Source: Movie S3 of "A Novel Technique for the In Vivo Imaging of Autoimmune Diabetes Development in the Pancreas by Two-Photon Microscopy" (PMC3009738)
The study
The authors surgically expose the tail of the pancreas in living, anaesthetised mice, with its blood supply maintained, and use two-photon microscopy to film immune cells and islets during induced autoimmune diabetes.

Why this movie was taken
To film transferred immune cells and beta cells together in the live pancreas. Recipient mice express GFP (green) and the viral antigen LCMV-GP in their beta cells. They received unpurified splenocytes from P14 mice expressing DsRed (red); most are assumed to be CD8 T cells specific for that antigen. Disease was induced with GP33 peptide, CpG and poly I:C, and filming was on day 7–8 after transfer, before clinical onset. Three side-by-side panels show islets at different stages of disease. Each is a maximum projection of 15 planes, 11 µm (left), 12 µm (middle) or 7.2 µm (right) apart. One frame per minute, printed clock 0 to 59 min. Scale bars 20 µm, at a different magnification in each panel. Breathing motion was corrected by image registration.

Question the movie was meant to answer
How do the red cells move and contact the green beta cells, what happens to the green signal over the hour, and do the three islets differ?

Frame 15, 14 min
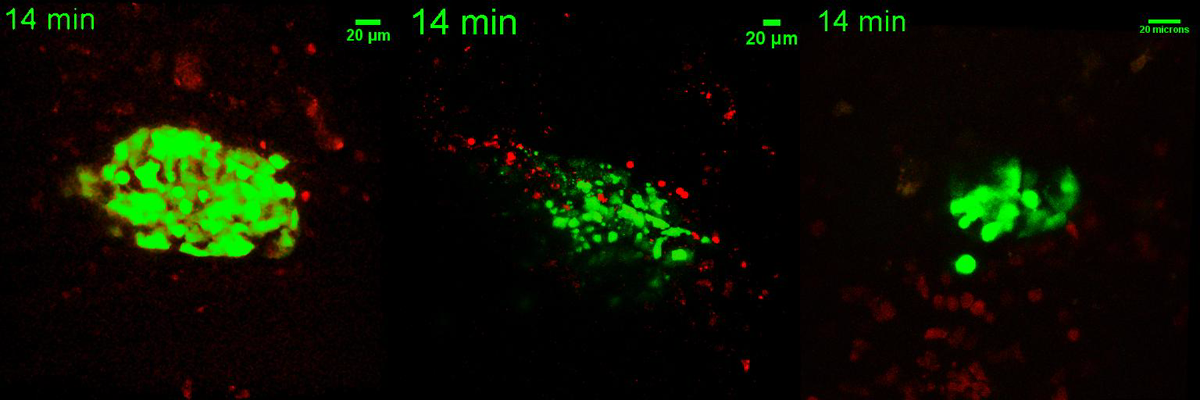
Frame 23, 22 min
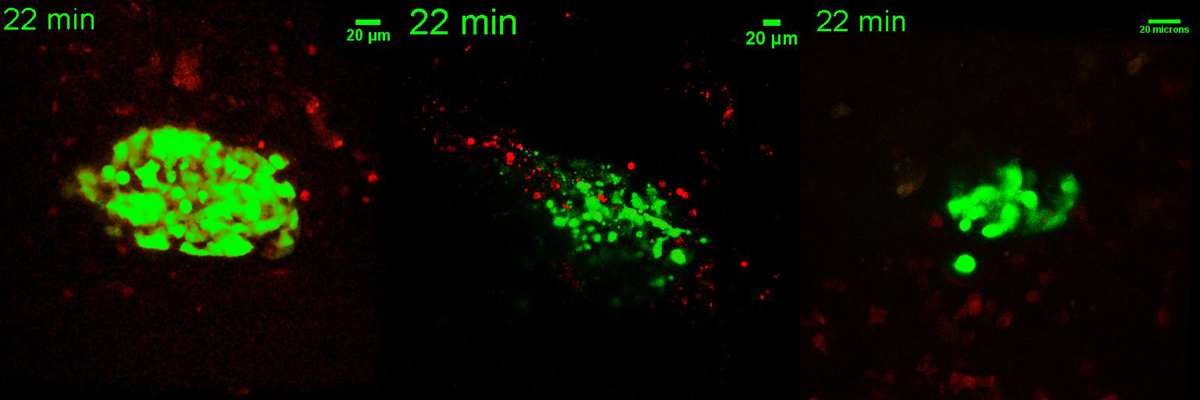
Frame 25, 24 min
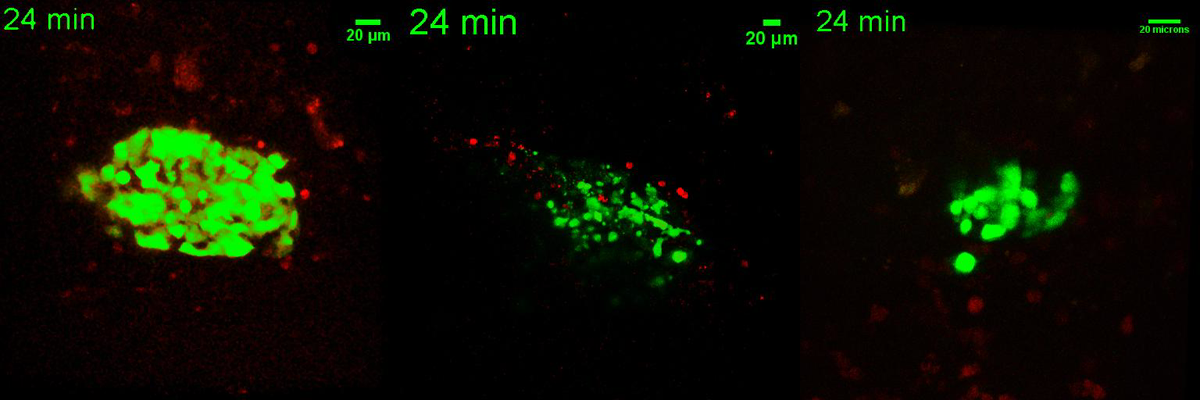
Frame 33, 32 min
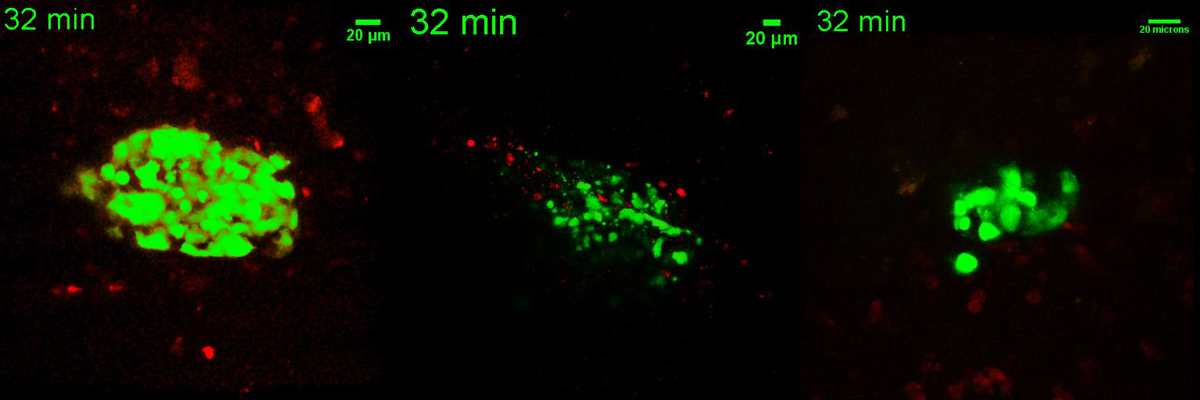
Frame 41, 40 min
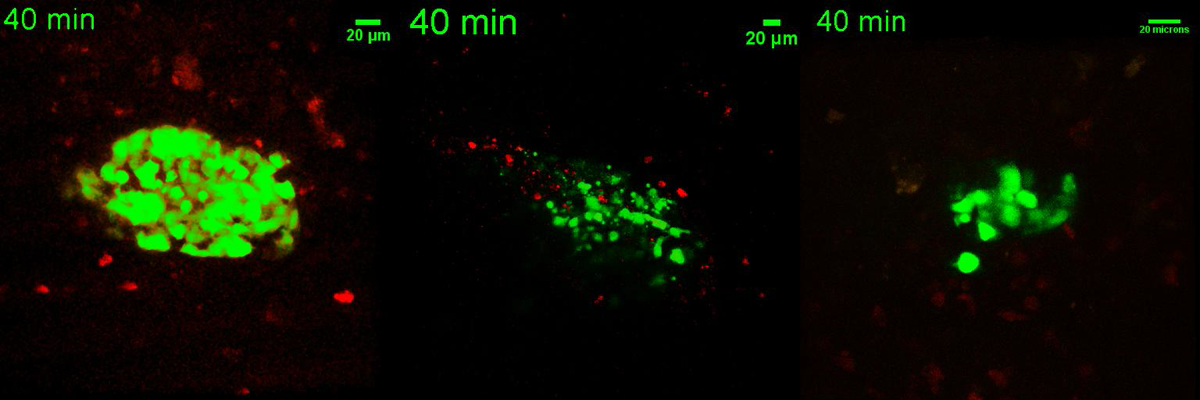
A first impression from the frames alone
Successive DsRed cells use the same docking site on the remnant, and both long stays are followed by faint DsRed inside the crescent. A DsRed cell sits at this edge at about 11-19 min, another at about 28-42 min, and a faint DsRed spot is back there at 59 min. After each of the two long stays the cell is lost from the edge and small faint DsRed specks overlap the crescent (about 21-25 min and about 44-50 min). The rest of the remnant's outline draws no comparable repeated stops. Repetition suggests a property of the place rather than chance search: an entry gap in the capsule or basement membrane, a capillary, a resident antigen-presenting cell, or one beta cell showing more antigen. Contact and entry are inferred, because this is a projection with 7.2 µm steps.

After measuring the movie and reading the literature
One islet edge is revisited by red cells
In one shrunken insulin-cell cluster, one edge position is visited three times in about half an hour by transferred red cells; the last two visits are certainly close to one unbroken track, and probably, but not provably, all three are one cell passing over or into the cluster and back out.

What cannot be tested comes first. This is a projection, so depth and entry are unknown; free tracking breaks at all three passages between edge and crescent, so identity across them is inferred; no vessel, matrix or dendritic-cell label is present, so the cause of site choice is untested. Everything rests on one site in one islet of one animal.

Seen: a red cell reaches the lower right edge of the green crescent at 11 min, stays to 19-20 min and fades there as specks appear about 7 µm inwards (21-25 min). From 26-28 min a red cell is at the edge again, backs off at 35-38 min, returns at 39-42 min, and faint red lies over the crescent at 45 min and intermittently to 50 min. A spot is at the edge at 59 min. No other part of the outline holds a bright red cell for more than 3-4 frames, also after correcting for fading, though short stops do recur on the lower side. The observation stands.

The reading of successive cells is only partly supported. Two of the three long stays are one unbroken track. Whether the first is the same cell is open: I put it at 60%. In favour, the second visit's spot grows from the crescent side and the nearest diffuse cell stays separate, and the paper counted one cell in prolonged contact here. Against, the track is broken, the equal steps are partly imposed by the green band that hides red, and path agreement is looser without a mask (0-3.2 µm). Two cells using one portal remains at about 30%.

The faintness over the crescent is at least partly display: red is suppressed over GFP, consistent with overlap subtraction in Methods. Movie S4 right appears to render the first visit, flipped (R2 0.92; a mirrored fit reaches 0.83 at another time, so shape decides). There the cell remains whole while passing onto the crescent, supporting continuity for one passage. It is drawn in front of the green, so sliding over the face is as likely as entry.

These cells' movement in and out of islets is already described as free and without delay at the border, and reused crossing sites are known in lymph-node venules. What is left is the repeated pause at one islet edge point, not found in the papers I could open; the key 2012 paper was unavailable. It is a modest lead. Unsubtracted z-stacks would settle identity and entry.

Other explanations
1. Two cells successively using one portal or attractive site, the second making the last two stays (about 30%). For: the track breaks between frames 21 and 27, and other red cells are near. Against: the second edge spot appears from the crescent side and the nearest diffuse cell stays separate. Not excluded.
2. Chance return of unrelated cells (about 7%). By inference about 3/48 to 3/22 that two long stays fall within one sector; one islet, so weak. No formal randomised-track test.
3. Specks are only subtraction or compression residue (about 3% for frames 22-26; plausible for much of 47-53). Against: coherent shape after edge loss, and S4.
4. Passage above or below the crescent, no entry: compatible with 60% case and roughly as likely as entry; 7.2 µm steps and S4 occlusion.
5. Cause of the site (gap, capillary, matrix strand, antigen-presenting cell, favoured beta cell): untested, nothing is labelled.

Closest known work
Nearest opened: PMC4983548 (review, passages): CTL in this RIP-GP/P14 model random-walk and move freely in and out of islets with no lag at the border. Same: in-and-out traffic. Left as new: stays of 4-10 frames at one edge point, repeated.
PMC3009738 (opened): same data, one prolonged contact, no return.
PMC6365440 (passages): T cells arrest in islet vessels near CD11c+ cells before entry; vascular, NOD.
PMC9715433 (passages): shared crossing hot spots in lymph-node venules; same idea, other tissue, many cells.
PMC5778106 (passages): CD8 cells arrest more inside islets; no site reuse in passages read.
PMC11228247 (passages): one-sided insulitis, fixed tissue.
PMC8410835 (passages): serial sublethal CTL hits on tumour cells.
Not available: PMC3248300 and PMC3554379, the key 2012 and basement-membrane papers.

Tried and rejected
Drift: green centroid and isolated ball move only a few px in the hour, too little for 17-px steps.
Repeated frames: none.
Fading: red falls overall (p99 of lower field 96 to 31-33) but the second visit peaks higher (162 against 136), so fading does not make the pattern; the outline scan was repeated with fading-corrected thresholds.
Withdrawn from my first draft: path agreement within 1.7 µm and equal step size as strong evidence, because the first was measured inside a path mask and the second is partly set by the green band.
Middle islet: a second possible revisited edge was seen but several cells were present, so not counted.
Not run: randomised tracks (visits are probably not independent). S1, S2, S5, S6 not opened: no transferred DsRed cells.

